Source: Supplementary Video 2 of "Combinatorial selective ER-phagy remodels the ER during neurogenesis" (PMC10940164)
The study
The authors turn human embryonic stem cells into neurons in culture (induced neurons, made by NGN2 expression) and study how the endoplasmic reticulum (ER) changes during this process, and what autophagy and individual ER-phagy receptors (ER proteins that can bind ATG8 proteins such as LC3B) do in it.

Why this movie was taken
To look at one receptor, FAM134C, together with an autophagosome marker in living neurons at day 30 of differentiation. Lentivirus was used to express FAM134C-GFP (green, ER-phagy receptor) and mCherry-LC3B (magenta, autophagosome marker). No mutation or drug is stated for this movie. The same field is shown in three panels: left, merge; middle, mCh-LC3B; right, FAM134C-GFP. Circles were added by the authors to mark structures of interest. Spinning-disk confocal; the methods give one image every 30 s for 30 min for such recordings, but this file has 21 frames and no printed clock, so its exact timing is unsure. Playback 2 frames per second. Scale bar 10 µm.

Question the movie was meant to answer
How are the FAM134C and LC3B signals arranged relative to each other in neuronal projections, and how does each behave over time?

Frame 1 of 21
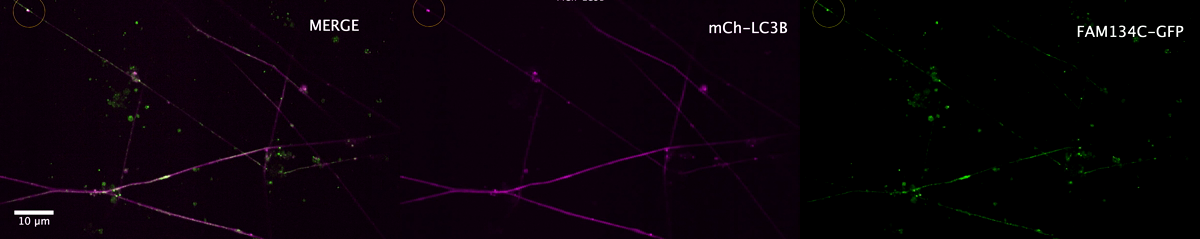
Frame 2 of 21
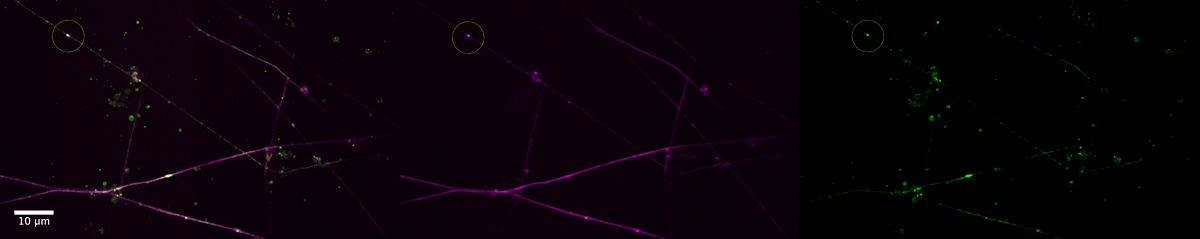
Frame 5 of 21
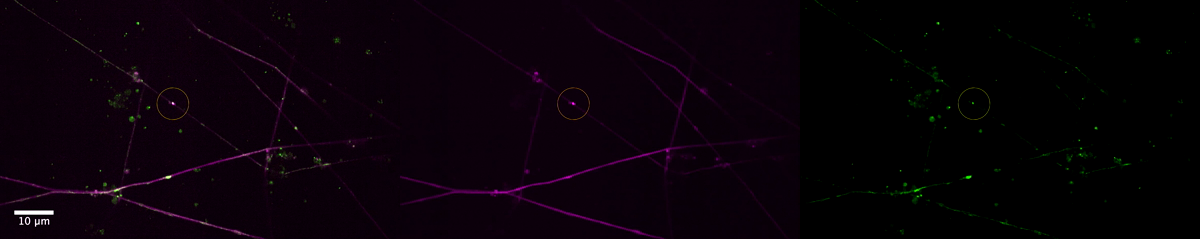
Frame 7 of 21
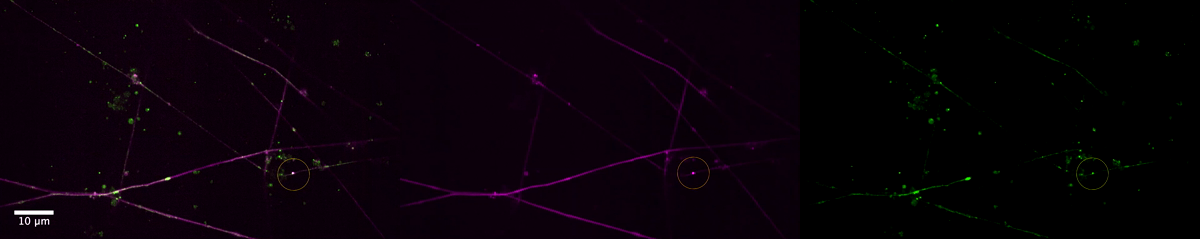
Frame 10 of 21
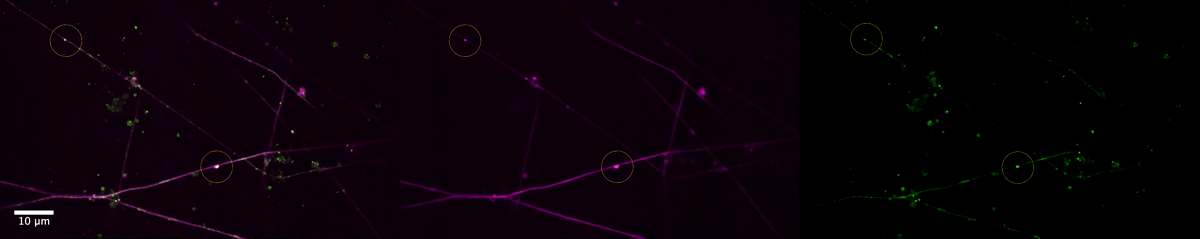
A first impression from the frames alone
Three successive carriers share a slow zone at one neurite contact and speed up beyond it. Frames: all three carriers on this neurite are slowest at or just before the same double-positive cluster. The first compartment makes steps of about 11 and 12 µm, drops to 8–9 µm at the cluster, then takes 20, 15 and 18 µm steps. The LC3B carrier without detectable FAM134C slows to about 2 µm there, then runs about 11 and 20 µm. The third makes two 11 µm steps, stalls and backs up about 10 µm short of the cluster, creeps through in 2–9 µm steps, then runs at 10–15 µm per frame. The notes treat these pauses one cargo at a time. Together they suggest a speed profile set by place as well as by cargo. Inference: the contact could be a swelling, a change in microtubule organisation, an ER-dense or lysosome-rich hub, or an adhesion that tethers autophagosomes. Differing pause lengths mean the zone acts probabilistically. With n = 3 and unsure frame timing, chance is possible.

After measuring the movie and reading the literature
Three carriers speed up along one neurite
Three of three autophagosomes following each other along one thin nerve fibre moved slower over the first half of the visible path than over the second, but their slowest points do not centre on the cluster and contact that was proposed to slow them.

The tests that matter most went against the contact. Time spent near process contacts is no more than chance for the three carriers or for all five tracked carriers (p = 0.31-0.58), and among early steps no excess centres on the cluster (p = 0.30). Tests needing markers, second-scale imaging or more carriers cannot be run on this file.

Three LC3B carriers follow each other along a thin neurite of a day-30 neuron, past a stationary cluster positive for FAM134C and LC3B where a side process meets it. After drift removal and a path kymograph, and with Fig. 4d fixing the interval at 30 s, the first carrier goes 12.4, 12.3, 9.0, 11.3, then 17-20 µm per frame. The FAM134C-undetectable carrier drops to 2.1 just before the cluster, then runs 11.8 and 19.2. The third runs 11.6 twice, backs up 2.6, creeps, then runs 10-17.

What I keep: 3 of 3 carriers, on one neurite, are faster beyond 48 µm than before it. This survives scanning the split point and leaving out any one carrier (p at most 0.04), though shuffled steps ignore that pauses persist. The slowest steps lie within 7.7 µm (p = 0.015), but this weakens to p = 0.13 without the second carrier and to p = 0.07 when only early steps are used. The local stall is significant only in the third carrier and lies 10-12 µm before the cluster.

Mixed evidence on contacts remains. A bundle carrier slows at its hub from 22.9 to 9.7 and 8.4, and a TEX264 carrier in Video 1 is slowest across a crossing. The three carriers are also somewhat slower at the later contacts at 72.6-79.2 µm. Yet only 5 of 14 contact-spanning steps are slower than every neighbour, and the bundle carrier passes two contacts in one 22.4-µm step. At 10 µm per step the test is weak.

The paper reports stops and backward moves and plots speeds; no speed against position appears in what I read. Place-linked pausing is well known: the nearest paper opened has LC3 amphisomes stopping at boutons, and vesicles pause at microtubule ends. What is new is only this case.

Commitment: a shared near-far speed difference is seen; that place causes it is inferred (55%); that this contact causes it is unlikely (15%). Any mechanism is untested.

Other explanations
1) Independent stochastic pauses, as in Fig. 4c with stops and backward movement. For: local slow zone significant only through C3; early-step spread p = 0.07; three carriers. Against: near-far difference in 3 of 3. 40%.
2) Slowing at contacts or crossings. For: bundle carrier drops from 22.9 to 9.7 and 8.4 at its hub (74.6-80.8 µm on its path); TEX264 carrier slowest at its crossing; at the 72.6-79.2 µm contacts all three carriers are below their fastest neighbouring step (C1 17.1 vs 20.5; C2 averages 10.65 after 19.2; C3 11.0 vs 16.6). Against: 14 distinct contact-spanning steps in 5 carriers, only 5 slower than every measured neighbour; residence test p = 0.31-0.58; bundle carrier passes two contacts in a 22.4-µm step. The test is weak at this sampling. 15%.
3) Gradual acceleration along the path rather than a local zone. For: near-far is the strongest feature. Against: C1 and C3 run 11.6-12.4 before slowing. 30%.
4) Bouton or lysosome hub: LC3 carriers are known to stop at boutons; no marker here, untestable. 15%.
5) Artefact: drift removed, one carrier seen per track by brightness. C2 is missing in f13, so its last two steps are an average. Under 10%.
These overlap and do not sum to 100%.

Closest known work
Nearest opened: PMC6884526 (passages). LC3b/SIPA1L2 amphisomes preferentially stop at active boutons in rat hippocampal axons. Same: place-linked stops of LC3 carriers. Differs: bouton marker there, none here.
PMC7873188 (passages): C. elegans synaptic vesicle precursors pause repeatedly at fixed positions taken as microtubule ends; summed pause probability 0.24 for retrograde. Same: probabilistic fixed sites. Differs: cargo, organism.
PMC6823667 (review, passages): stationary cargo, mitochondria and actin-rich regions slow passing cargo, citing Che 2016 (PMC4695265) and Sood 2018 (PMC13083050); both tried, not in the open collection.
PMC10645962 (passages): traffic jams at cytoskeletal intersections; not axons.
PMC10304398 (abstract only): pauses and reversals of autophagosomes in LRRK2-mutant human neurons.
What is left as new: only the case, FAM134C-positive and FAM134C-undetectable LC3B carriers sharing a near-far speed difference on one human neurite.

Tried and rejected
Contact as cause: residence tests p = 0.31-0.58. Cluster-centred window: p = 0.30. My first contact table used wrong contact positions (66, 72, 93 µm); it was replaced by a check with positions measured on the path, and my earlier statement that C1 crosses two later contacts at 20.5 and 17.1 is withdrawn: both are crossed within the 17.1-µm step. Drift, circle edges read as puncta and identity swap rejected. Cluster brightening as a merging sign: C1 raises it (41 vs about 32) but C3 does not, so the measure is insensitive. Window tests with p < 0.001 in a check mix the near-far difference with C3's stall and are not relied on.
Not possible: markers, faster sampling, more carriers on this neurite, a second neurite with successive carriers.

